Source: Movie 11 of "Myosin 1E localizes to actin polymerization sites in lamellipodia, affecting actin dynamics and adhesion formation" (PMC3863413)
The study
The authors express tagged full-length or shortened Myosin 1E, a long-tailed, membrane-binding motor protein, in cultured cells spreading on fibronectin, and examine lamellipodia and cell-matrix adhesions.

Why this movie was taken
It belongs to a set comparing cells expressing different constructs. Here the cells express EGFP-Myosin 1EΔTH3, which lacks the C-terminal SH3 (TH3) domain. They are probably RPTPα+/+ mouse embryonic fibroblasts, though the caption does not name the line. Green is the EGFP-tagged construct, and its signal was also used to outline the cells. Four fields are shown in a 2 × 2 layout; the paper does not describe the panels separately. Widefield live imaging, 20× air lens, one frame every 2 min for 1 h, starting about 30 min after attachment to fibronectin; the printed clock runs from 0 to 60 min. Scale bar 10 µm.

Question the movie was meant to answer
How do cell outline, size and orientation behave over an hour in cells expressing this construct?

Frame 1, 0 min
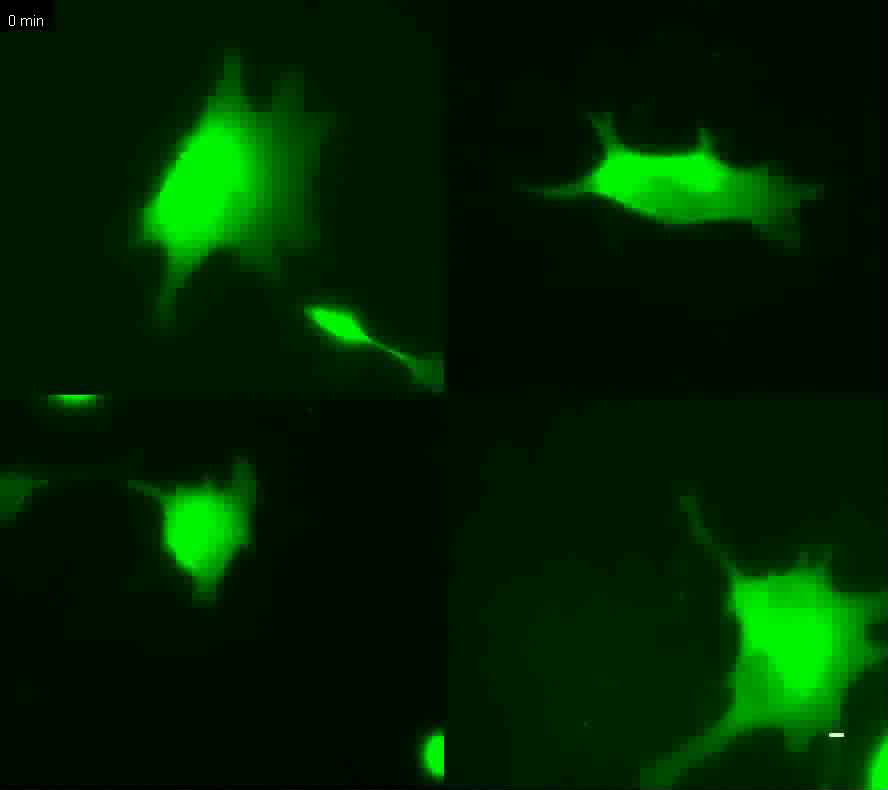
These are probably fibroblasts, settling onto fibronectin about half an hour after attachment. Spreading normally depends on integrins gripping fibronectin and signalling to Rac and Arp2/3, whose branched actin pushes out lamellipodia; new adhesions hold those sheets while actomyosin tension pulls the rest of the edge inward. Myosin 1E is a single-headed motor whose head binds actin; in its tail TH1 binds acidic membrane lipids, TH2 adds basic residues and an ATP-insensitive actin site, and the SH3 domain (TH3) binds proline-rich partners [PMC7177449]. The file order of the movie set makes the construct here more likely the EGFP-tagged tail (TH1+2+3) than EGFP-Myosin 1EΔTH3. The tail should keep membrane and partner binding but cannot walk on actin, so it might compete with the cell's own Myosin 1E; ΔTH3 would instead keep the motor and lose the SH3 partners. The hour ahead shows how such cells hold an outline, grow and keep a direction.

The cells have already left the rounded state but are unevenly spread. Several extend tapering processes with concave edges between them, as expected when tension bows the membrane between anchored points. One elongated cell has thin processes at one end and a broader, dimmer, ragged sheet at the other, possibly a lamellipodial front; another has a wide dim skirt along one flank. The compact cell's thin process continues as a faint strand toward a neighbour at the edge of view, so that side may be held by another cell as well as by fibronectin. The construct is brightest over cell bodies, but in widefield this largely follows thickness, so enrichment at the edge cannot be judged. A single frame cannot show which processes are advancing.

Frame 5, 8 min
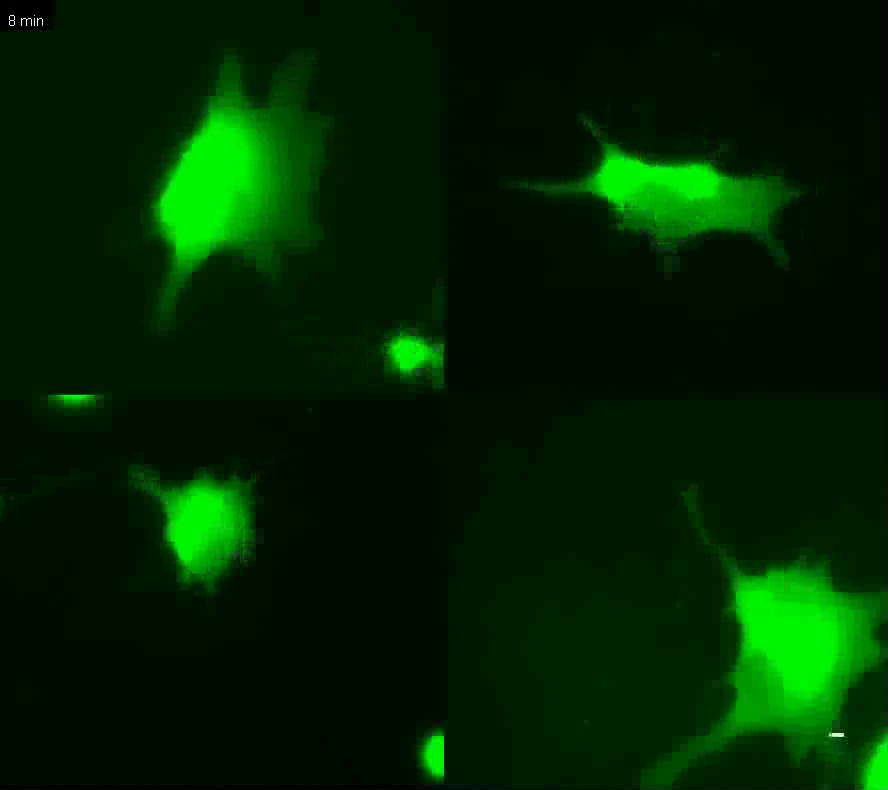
Cells expressing the construct can still contract and remodel their edges quickly, but not all do so at once. The small spindle-shaped cell rounds up within about 4 min, and its body travels steadily along its thin tether, shortening it until the body meets the spread sheet at the other end. Its trailing adhesions have probably let go, with actomyosin tension pulling the body toward the end that still grips. The even pace suggests sustained contraction rather than one elastic snap.

The elongated cell redirects its growth: from about 6 min a ragged protrusion emerges from its previously smooth flank, probably driven by new branched actin, while a short process opposite disappears. Its broad end draws in to tapering prongs, which weakens my earlier suggestion that it was the leading front. The compact cell loses a corner process and gains a ragged margin. The two large cells largely hold their shape, probably through stable adhesions, although one pulls in a corner opposite its dim skirt.

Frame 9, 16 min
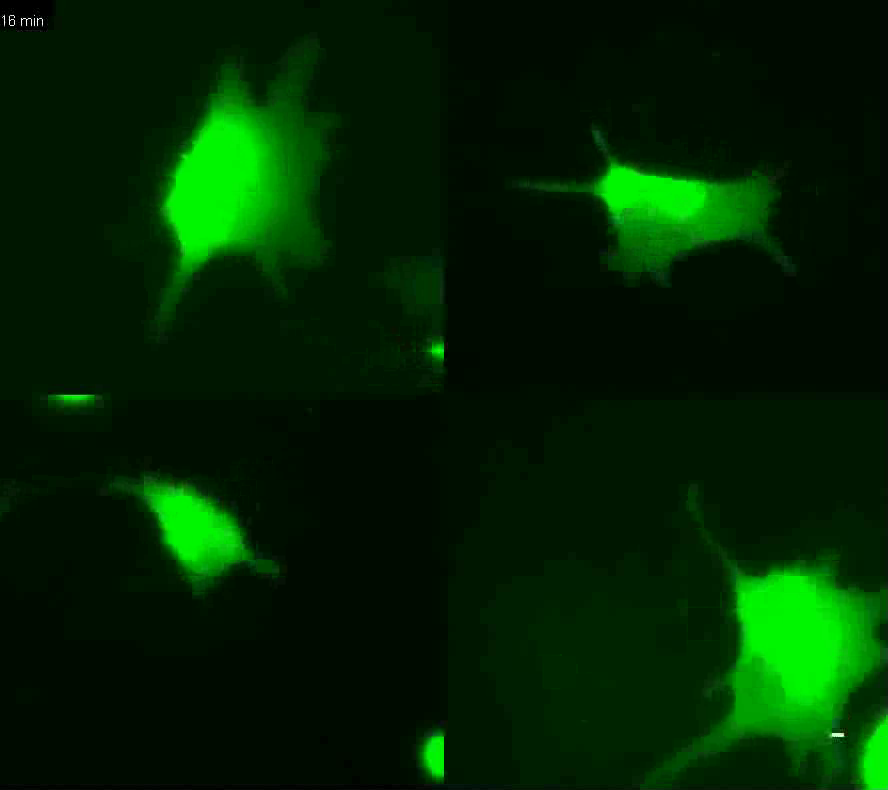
Cells are now turning scattered edge activity into fewer, more defined protrusions. The compact cell changes most: its spiky margin smooths over, a thin process emerges by about 12 min, and by 14 min the body is drawn out between it and the older process opposite. The older process has not stopped growing; it broadens briefly and its tip also moves outward, along the faint strand that runs toward a neighbour at the edge of view. Both ends are therefore extending, and tension between them probably suppresses protrusion along the sides, giving a bipolar axis. Which end would lead is still open, and one end may be guided or held by the neighbour rather than by fibronectin alone.

The elongated cell's flank protrusion persists and broadens into a lobe, shifting toward the end with thin processes, and the cell body begins to shift sideways toward that flank. The neighbouring edge bows into a deeper arc, as expected if the lobe has gained adhesions. Its far end blunts as the pointed tip withdraws, so protrusion in one region and retraction in another proceed together.

The small rounded cell has almost slid out of view, so its fate is unknown. The two large cells keep their outlines; one lengthens slim processes from its dim skirt, the other adds only a small spur on its concave edge.

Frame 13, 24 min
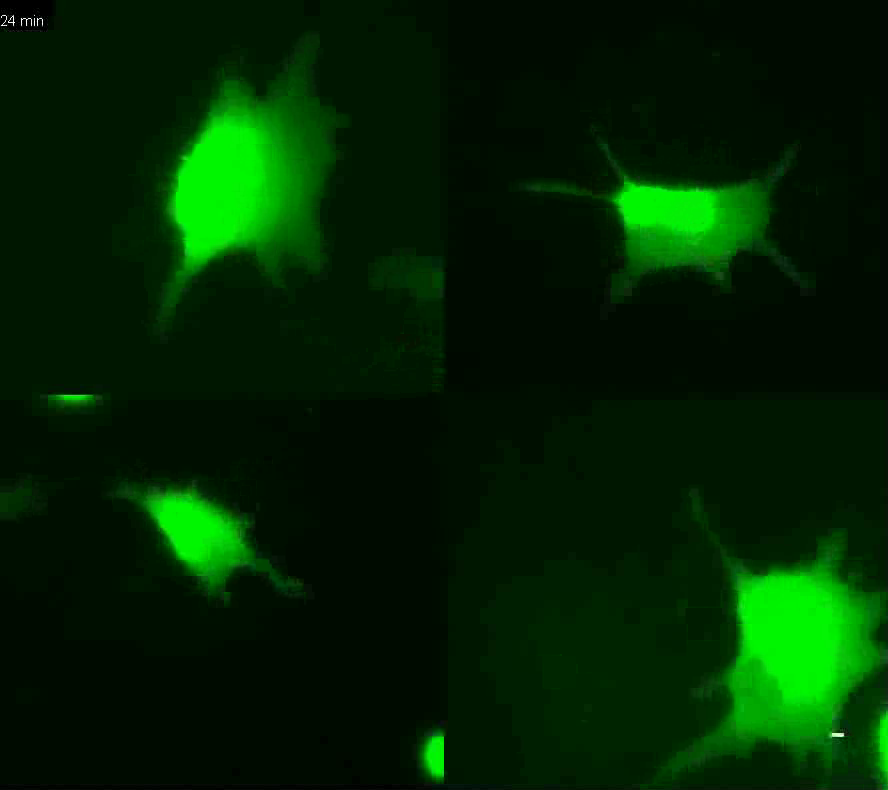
Cells expressing the construct keep remodelling, and the elongated cell splits its edge activity among several processes rather than committing to one front. Its flank lobe narrows to a point, and by 22 min a second prong has grown nearby, leaving a curved edge between them. The blunt far end also sends out a new process from 18 min, so I overstated the lobe as a consolidating protrusion. The cell body nevertheless keeps shifting toward that flank and retreats from the thin process at its opposite end, whose tip barely moves. That tip is probably still anchored while contraction hauls the body away, drawing the process out like a retraction fibre.

The compact cell steadily lengthens its newer process, while its older process stops advancing around 20 min and then draws back slightly; this tentatively favours the newer end as the front. Its flank becomes finely ragged again, so side protrusion is not fully suppressed.

One large cell draws its smooth flank slightly toward its dim skirt, whose outer margin advances a little; the other extends a process from its upper margin and lengthens its spur.

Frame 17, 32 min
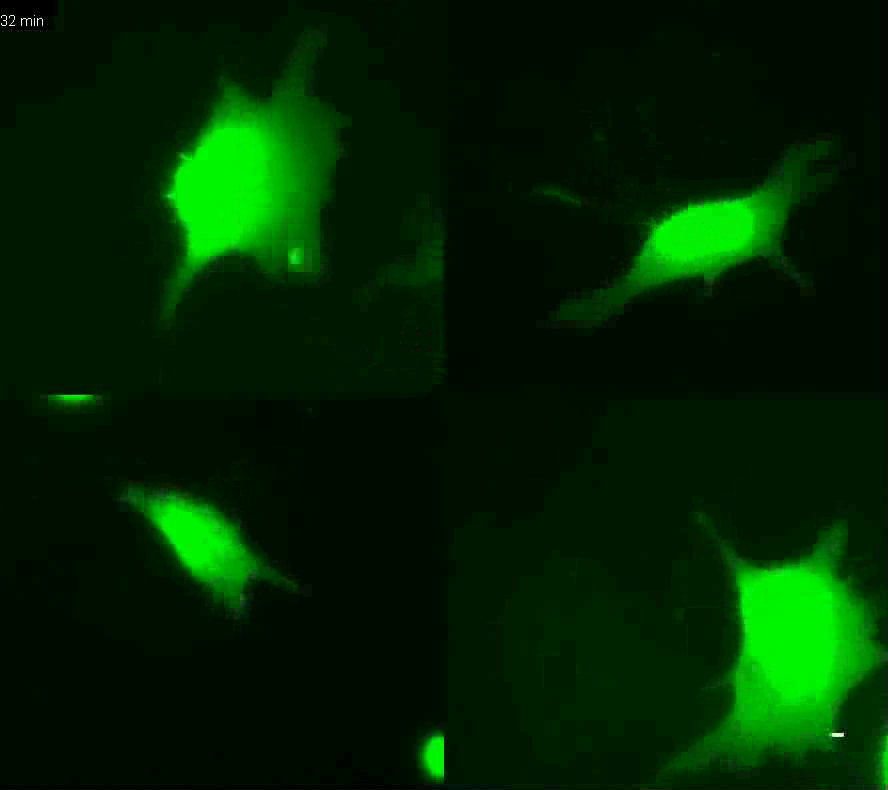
The elongated cell now makes its fastest move: its body shifts sideways by about a seventh of its length, away from the long process it is leaving behind and toward the flank that had protruded. Its competing protrusions meanwhile resolve into two dominant ends. From 28 min one corner process broadens into a ragged lamella, probably through branched actin, while the former flank lobe lengthens and widens into a dim, flattened foot at the opposite end. One thin process withdraws within about 4 min and the second flank prong also recedes, leaving only a small spur by 32 min. The body swings into line between the two ends, as expected if their adhesions now carry most of the tension.

The long process left behind thins until its connection fades by 30–32 min, with its tip still in place. This supports the retraction-fibre reading, though the link may have snapped or simply become too thin to detect.

The compact cell extends a ragged corner beside its thin process, then narrows it as the body lengthens and its flank smooths; protrusion shifts within the same end. At its other end, the faint strand toward the neighbour is no longer seen from about 30 min, so any hold from that cell has probably been lost, though very dim links could escape detection. The large cells stay spread: one loses a slim process beneath its skirt, and the other shortens its spur and its longest thin process.

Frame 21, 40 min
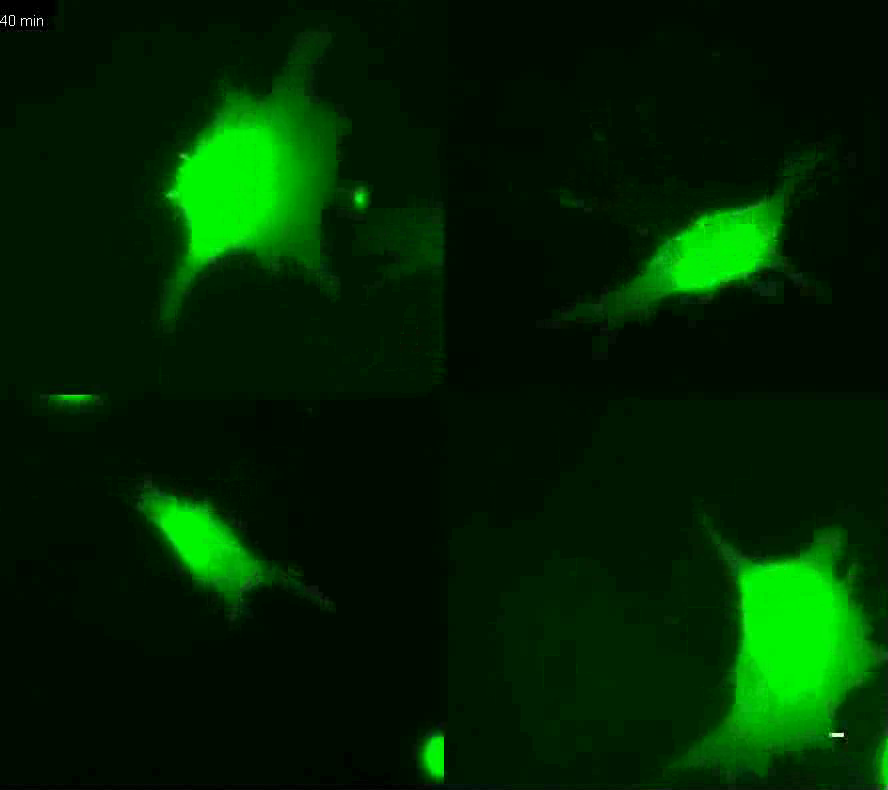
Net movement is now clearest in the elongated cell, whose body travels on in the same sideways direction, though more slowly than before. It does not hold its two broad ends. The ragged lamella narrows to a thin process from about 34 min and the opposite foot tapers, while the body bulges toward the flank facing away from the left-behind fragment. There a ragged margin appears near the foot by 40 min, with another faint protrusion beside the thin corner process, so I overstated the resolution into two dominant ends. New edge growth therefore stays on the side toward which the cell is moving, probably where fresh adhesions take up the load. The fragment's outer tip also shortens toward the cell, suggesting its anchorage is weakening and perhaps that a thin tether still pulls it.

The compact cell stretches rather than moves. Its thin process extends and its opposite tip draws in, but the body between them stays almost where it was. The newer end remains the likelier front, yet contraction has not released the rear enough to carry the body.

The large cells change little: one regrows a slim process from its skirt, the other loses its spur and slightly withdraws its longest corner. A dim neighbour's sheet advances across the gap toward the skirted cell from about 36 min.

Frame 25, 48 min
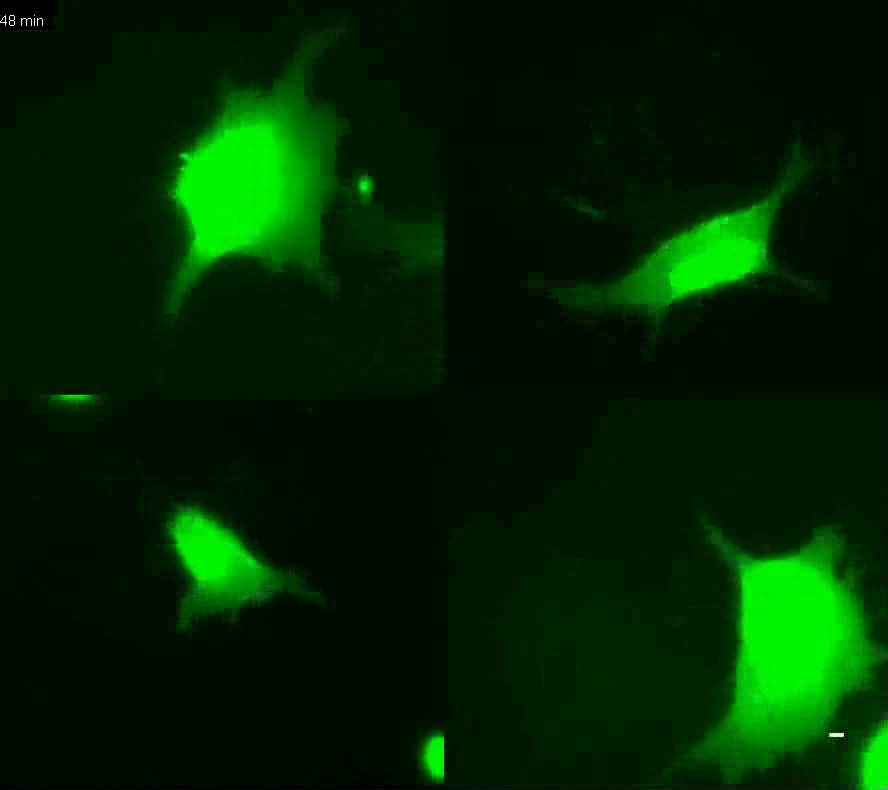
The compact cell now starts to move as a whole, by pulling in its rear while it broadens its leading region. Its trailing end loses its ragged tip and rounds up, most clearly after 44 min, as expected if the last rear adhesions release under actomyosin tension; the rear covers about three times the distance of the front, so the cell shortens. The thin front process flares briefly around 42–44 min but its tip hardly advances. Instead, the small spur beside it widens from about 44 min into a dim, ragged sheet with its own corner, making the cell triangular. Branched actin probably drives this sheet, so the newer end still leads, but I put too much weight on the thin process as the front.

The elongated cell's sideways travel stalls. Its tapered foot lengthens again and swings toward the left-behind fragment's side. The ragged margin near it narrows to a single spike by 44–48 min, perhaps where one adhesion held while the neighbouring edge withdrew. The opposite corner process also swings and thins. The fragment creeps toward the cell, and from about 44–48 min a faint strand trails from its outer end toward its old anchorage. It is thus probably being stretched between a remaining anchor and a tether to the cell too thin to see.

The large cells mostly hold their outlines, while the neighbour's dim sheet reaches the edge of the skirted cell.

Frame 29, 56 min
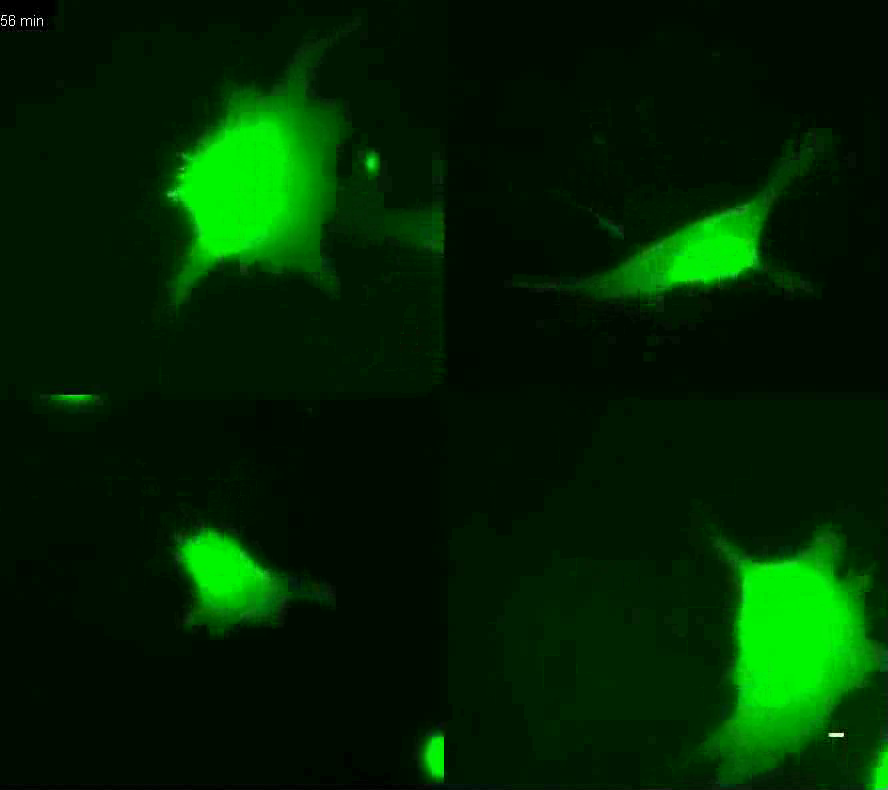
The compact cell now moves forward as a whole. Its rounded rear draws steadily toward the front and the body's leading edge advances at roughly three-quarters of that rate, so the cell shortens only a little. The ragged front sheet loses its sharp corner and the thin process swings and blunts, so the advance comes from the body filling its leading region rather than from one long protrusion. Rear release and frontal adhesion are probably coupled here, with contraction transferring the body onto adhesions already made under the sheet.

The elongated cell keeps exchanging one protrusion for another while its body stays in place. It loses its side spike by about 50 min, and that flank smooths as the foot narrows and lengthens. At the other end, the corner process flares into a faint ragged tip by 56 min, probably renewed branched-actin growth. This restores a stretched two-ended axis without a clear front. The left-behind fragment moves noticeably closer to the cell and faster than before, drawing out a fine strand behind it toward its old anchorage. That strengthens the hidden-tether reading, because something on the cell side must be pulling against the strand.

The skirted cell shows more fine bristles on its opposite flank, either filopodia or retraction fibres, and the dim neighbour still spans the gap to its skirt. The other large cell pulls in its lower corner.

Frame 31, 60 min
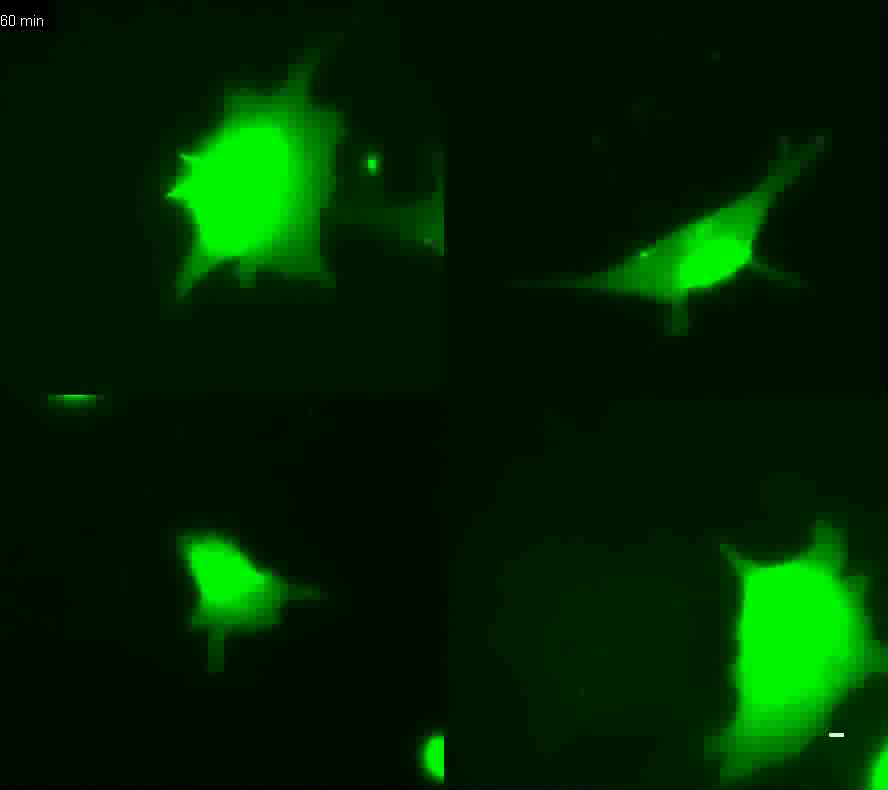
Cells expressing the construct are still starting new protrusions at the end of the hour. In the compact cell, a nub on the ragged front sheet appears by 58 min and becomes a narrow process by 60 min, while the rear goes on creeping forward to 58 min; local actin assembly has probably refocused part of the front sheet. The elongated cell does the same on the flank facing away from the fragment: a bump at 58 min becomes a distinct process by 60 min, so that flank's smoothing was only a pause.

The left-behind fragment nears the elongated cell by 58 min, still trailing its fine strand. By 60 min it is gone from its old place and a bright spot sits on the cell's edge, further along the fragment's path. This suggests recovery along a hidden tether, though fusion is unresolved.

The skirted cell adds a short stub below, and the dim neighbour still reaches its skirt; the other large cell keeps its broad outline. Apparent shortening of dim tips is uncertain because the last frame is coarser. Over the hour the elongated cell moved sideways by about a third of its length before stalling, the compact cell moved late by a similar fraction, and the large ones largely held their outlines. Without control cells in these fields, none of this can be attributed to the construct.

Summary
Spreading cells balance actin-driven protrusion and integrin anchorage against actomyosin tension. By the file order of the movie set, these cells more likely express the EGFP-Myosin 1E tail (TH1+2+3), which lacks the motor, than ΔTH3. They protrude, retract and contract throughout the hour, to different degrees. A small spindle cell rounds up and travels along its tether within 8 min, and has almost left view by 16 min. The elongated cell replaces its ragged broad end with a flank lobe (6–16 min), then its body moves sideways toward that flank, fastest at 24–32 min, by about a third of its initial length. It stalls after about 40 min and keeps exchanging processes. It leaves a process tip behind at 30–32 min, which creeps back and vanishes from its old place by 60 min. The compact cell becomes bipolar by about 14 min but its body hardly moves until 40 min; then its rear pulls in, a front sheet widens (44–48 min), and it advances about a third of its length, starting a new process at 58–60 min. The skirted cell's body shifts toward its skirt, which a dim neighbour's sheet reaches by about 44–48 min; the other large cell gradually withdraws its long lower process. Actin, adhesions and force are inferred; only EGFP is visible.

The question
The movie answers the question partly. Outline is dynamic in the two smaller cells: outlines 8 min apart overlap by about 65–72%, against 91–94% in the large cells. Direction is not random throughout: each smaller cell has one period of consistent movement, though its protrusions keep changing. The large cells stay broad with roughly constant orientation. Size changes modestly: the elongated cell loses roughly 15–25% of its outlined area, the compact cell changes little, and the skirted cell gains about a tenth. The other large cell gains nothing at its faintest outline, although it is partly cropped and brighter thresholds give a gain, so no strong spreading is shown. In companion movies the same overlap is 86–91% for mApple-Myosin 1E cells, 84–93% for probable EGFP-paxillin cells and only 51–67% for probable ΔTH3 cells. With four cells each, different magnification and uncertain labels, this only hints that constructs differ.

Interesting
The elongated cell's left-behind tip speeds up toward the cell (40–58 min) while drawing a fine strand behind it, and a bright spot then appears on the cell edge (60 min). This suggests a fragment stretched between an old anchor and a hidden membrane tether; moderately likely, with fusion unproven. A bright membrane dye, faster imaging and laser cutting of either side would test it.

The skirted cell's body shifts toward its skirt while the outer margin advances only slightly (0–60 min). The skirt may be an anchored lamella toward which rear contraction pulls the body; the shift is clear, the mechanism is a guess. Paxillin imaging, traction force microscopy and blebbistatin would test it.

The clipped bright centre grows about 1.5-fold in the skirted cell and 2.6-fold in the other large cell (0 to 58 min), while their faintest outlines change by about a tenth or less. Backgrounds stay nearly steady and the elongated cell's clipped centre shrinks, so overall display rescaling is unlikely. The large cells may be thickening or accumulating construct; confidence is low because the signal is clipped. Confocal volumes with a cytosolic reference dye and unsaturated exposures would separate these.

